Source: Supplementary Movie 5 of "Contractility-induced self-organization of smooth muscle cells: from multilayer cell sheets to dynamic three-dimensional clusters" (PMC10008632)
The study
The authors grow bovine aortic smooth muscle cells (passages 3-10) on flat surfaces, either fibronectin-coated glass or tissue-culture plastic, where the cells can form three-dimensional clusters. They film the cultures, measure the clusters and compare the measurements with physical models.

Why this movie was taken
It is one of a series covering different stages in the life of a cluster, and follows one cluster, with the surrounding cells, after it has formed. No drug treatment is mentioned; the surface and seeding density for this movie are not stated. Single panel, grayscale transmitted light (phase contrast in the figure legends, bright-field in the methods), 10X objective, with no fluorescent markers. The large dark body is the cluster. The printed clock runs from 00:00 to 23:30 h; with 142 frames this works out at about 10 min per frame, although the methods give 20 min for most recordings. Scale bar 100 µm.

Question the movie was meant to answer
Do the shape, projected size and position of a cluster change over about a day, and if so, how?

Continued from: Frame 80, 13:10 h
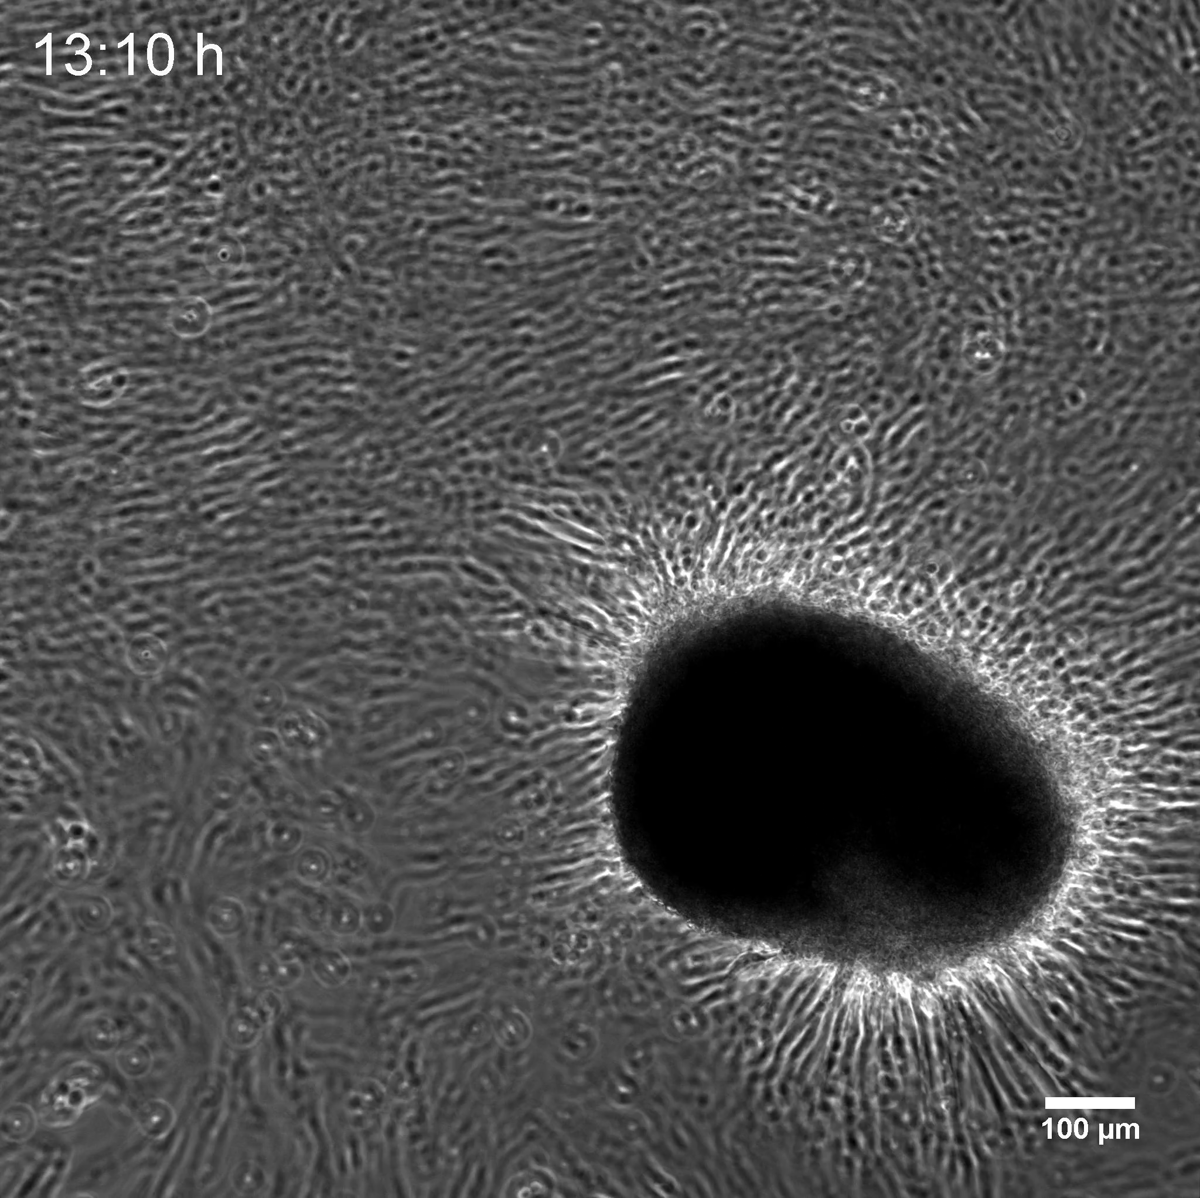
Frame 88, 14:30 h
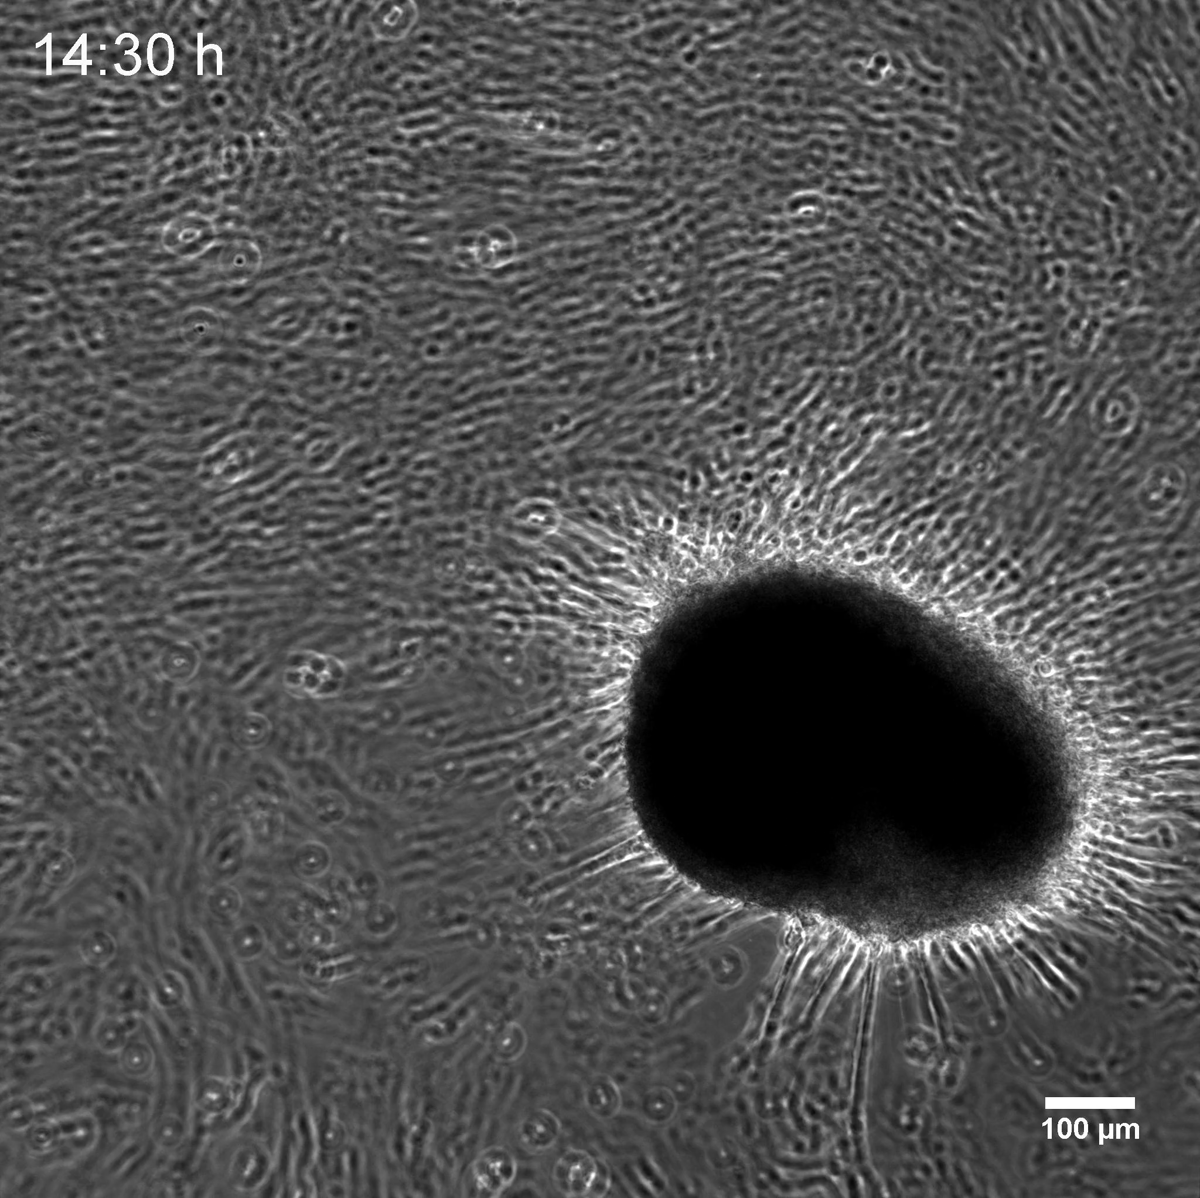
The cluster is now being pulled toward the sheet while the tissue on its opposite flank gives way. Both long flanks shift about 35–40 µm in 80 minutes, at a fairly even 25–35 µm/h with only a brief rise to about 45 µm/h at 14:20. The wide lobe withdraws only about 15 µm and the narrow end barely moves, so shape hardly changes and projected area falls by only about 2%.

The dense fan of cells on the far flank thins by 13:50. By 14:20 it has opened into bare patches crossed by straight strands, the longest over 200 µm and still joined to cells farther out. These are probably cells that kept their adhesions and were drawn taut while their neighbours detached, retracted or were pulled into the mass. This supports my earlier guess that they resist the withdrawal. The opening of the gap brings only a small gain in speed, so either the surviving strands still hold the cluster back, or its steady movement is tearing the cells rather than being freed by their loss. The persistent translucent wedge travels with the body, so its interior is not visibly remixing.

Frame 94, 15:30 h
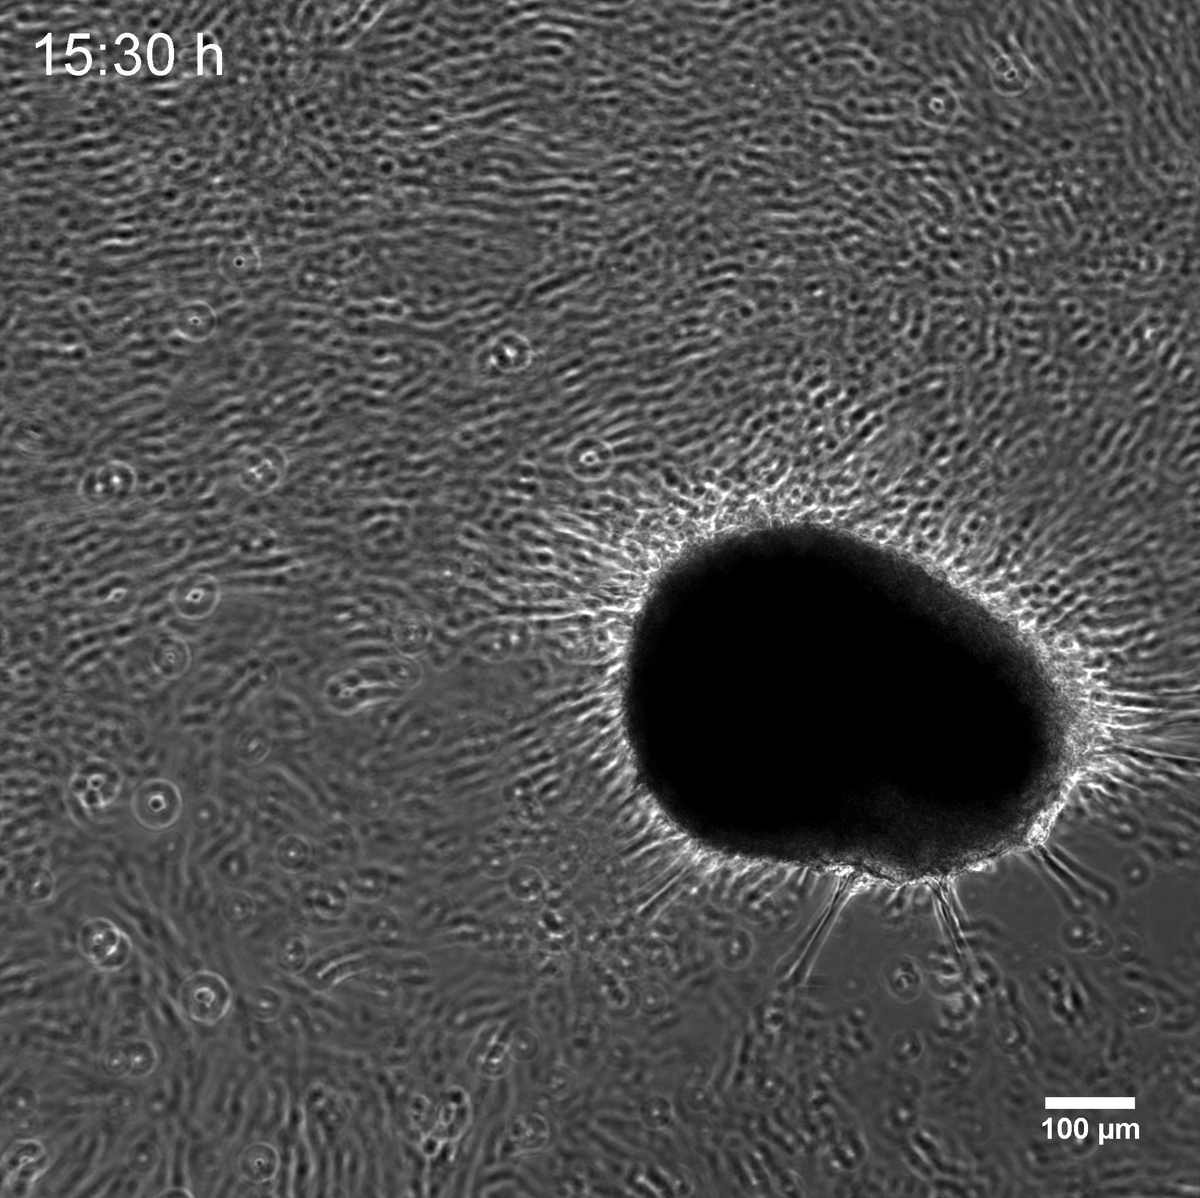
The cluster is still being drawn toward the sheet, while its opposite flank loses anchorage in stages. The long taut strand is gone between 14:40 and 14:50, and by 15:00 the neighbouring bundle has also shortened or released. From 15:10 a new bare gap opens beside the far corner of the narrow end. By 15:30 the dense fan is reduced to a few strand bundles, which probably now carry load previously shared by many cells. Their bright, slightly pointed insertions on the border fit local pulling.

The far flank withdraws about 65 µm and the sheet-facing flank advances about 50 µm. The body moves at about 35–45 µm/h until 15:00, then accelerates to about 105 µm/h in the last ten minutes as the gap widens. This strengthens the link between lost anchorage and movement, without settling which comes first.

Projected area falls by about 3%. The translucent wedge shrinks and darkens, so its cells are probably compacting or thickening. The wide lobe's trailing end hardly retracts and the narrow end draws back by about 10 µm, so movement is now sideways rather than narrow end first. In front of the lobe, the radial fan of sheet cells loses order from about 15:00, perhaps because these cells shorten or are overrun.

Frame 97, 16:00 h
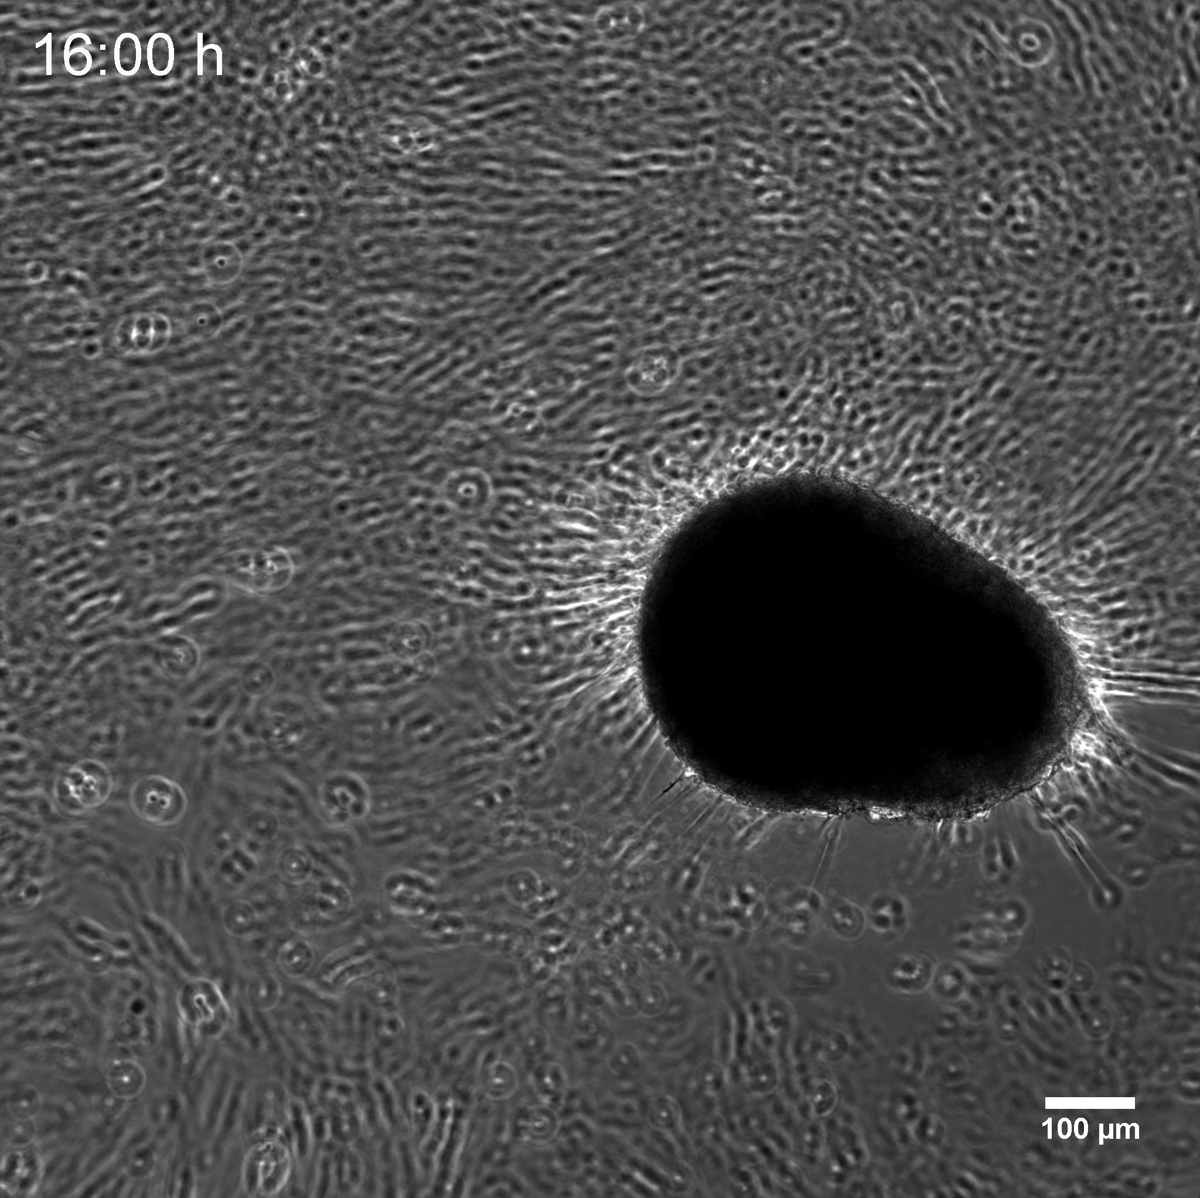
The cluster breaks most of its remaining far-side anchorage and slides faster toward the sheet. The two strand bundles release in turn: one has lost its long reach by 15:40, the other has shortened to a stub by 15:50. Only short threads remain by 16:00, with rounded cells in the bare gap, probably recoiled or left behind. Over these 30 minutes both flanks move about 60 µm toward the sheet. The fastest step, about 165 µm/h, comes between 15:40 and 15:50, just as the last long bundle lets go. The surrounding cell layer stays in place, so the body really does slide relative to it.

One strand near the narrow end keeps its foot fixed while the border recedes, lengthening by about a third. It is stretched passively, which supports resisting tethers against a pull from the sheet side.

The far-side bulge flattens, the translucent wedge thins to a rim, and area falls by 1–2%, consistent with tension rounding a border freed from its anchors. Gaps also open between taut strands at the narrow end.

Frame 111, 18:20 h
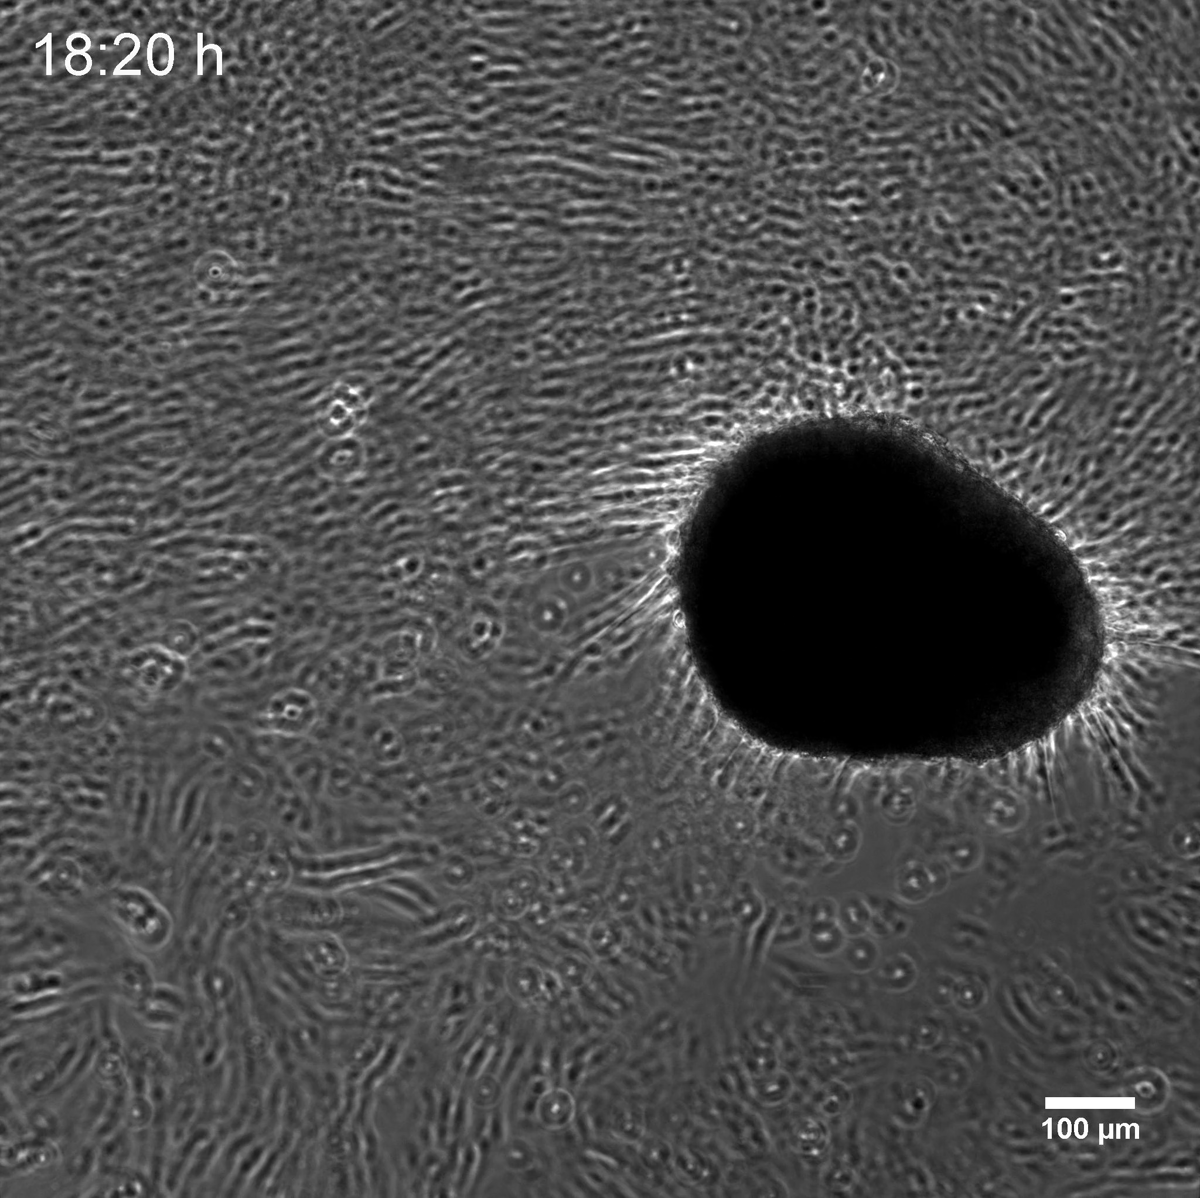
The cluster keeps sliding toward the sheet but slows after its release. Both long flanks move about 65 µm in 140 minutes, roughly half of it before 16:50, as expected if the tension freed by the lost tethers is running down. Its speed falls from about 50 to just over 20 µm/h by 17:20. Distant cells do not move with it, so it travels over or into the sheet rather than dragging the whole layer along. The bright radial fan of sheet cells facing it has dimmed and lost most of its order, as expected if these cells relaxed, were overrun or were taken up.

The far flank probably regains anchorage: the few long threads give way to a fringe of short radial strands, clearest from 17:30, that could be surface cells spreading onto cleared substrate. They may add drag.

The wide lobe, nearly stalled earlier, retracts again: about 40 µm, mostly after 17:10, while its trailing corner thins to oblique taut strands beside a widening gap. The narrow end advances about 10–25 µm. Length therefore shortens only slightly, to about 490 µm, and area by 1–2%: movement has regained a narrow-end-first component, correcting my view that it had become mainly sideways.

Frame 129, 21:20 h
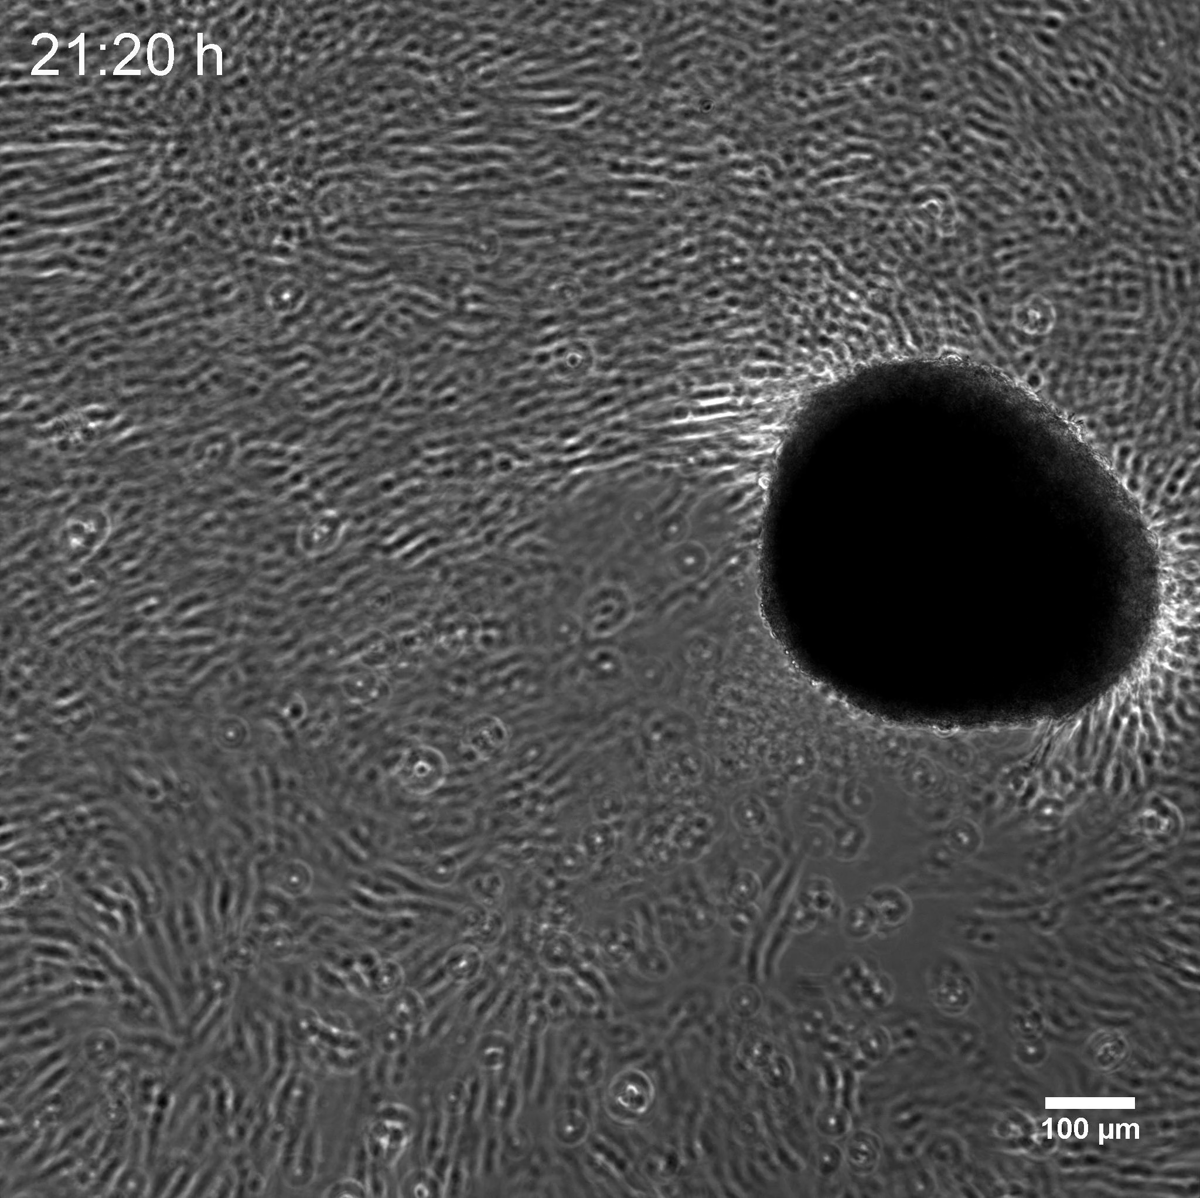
The cluster gives up most of its remaining anchorage on the trailing side and far flank, moves off in a second burst, and then slows down. Between 18:40 and 19:00, as threads at the lobe's trailing corner are drawn out and lost, the body briefly reaches about 85 µm/h. The wide lobe retracts about 60 µm by 19:20 while the narrow end advances by roughly half that, so this is mostly whole-body movement. The lobe moves only another 35 µm or so in the next two hours, even as the last threads shorten and disappear. Drive is therefore probably running down, or the sheet and packed interior now resist more.

My suggested far-flank re-anchoring did not last: the fringe is mostly gone by 20:20, except near the narrow end, leaving a smooth border and grainy residue on vacated substrate.

The body shortens by about 30 µm and broadens by about 20 µm, with projected area nearly constant. This suggests cell rearrangement rather than further compaction, although slight rotation could contribute. The bright sheet bundle persists at the lobe's sheet-side corner, probably under tension and now restraining its retreat.

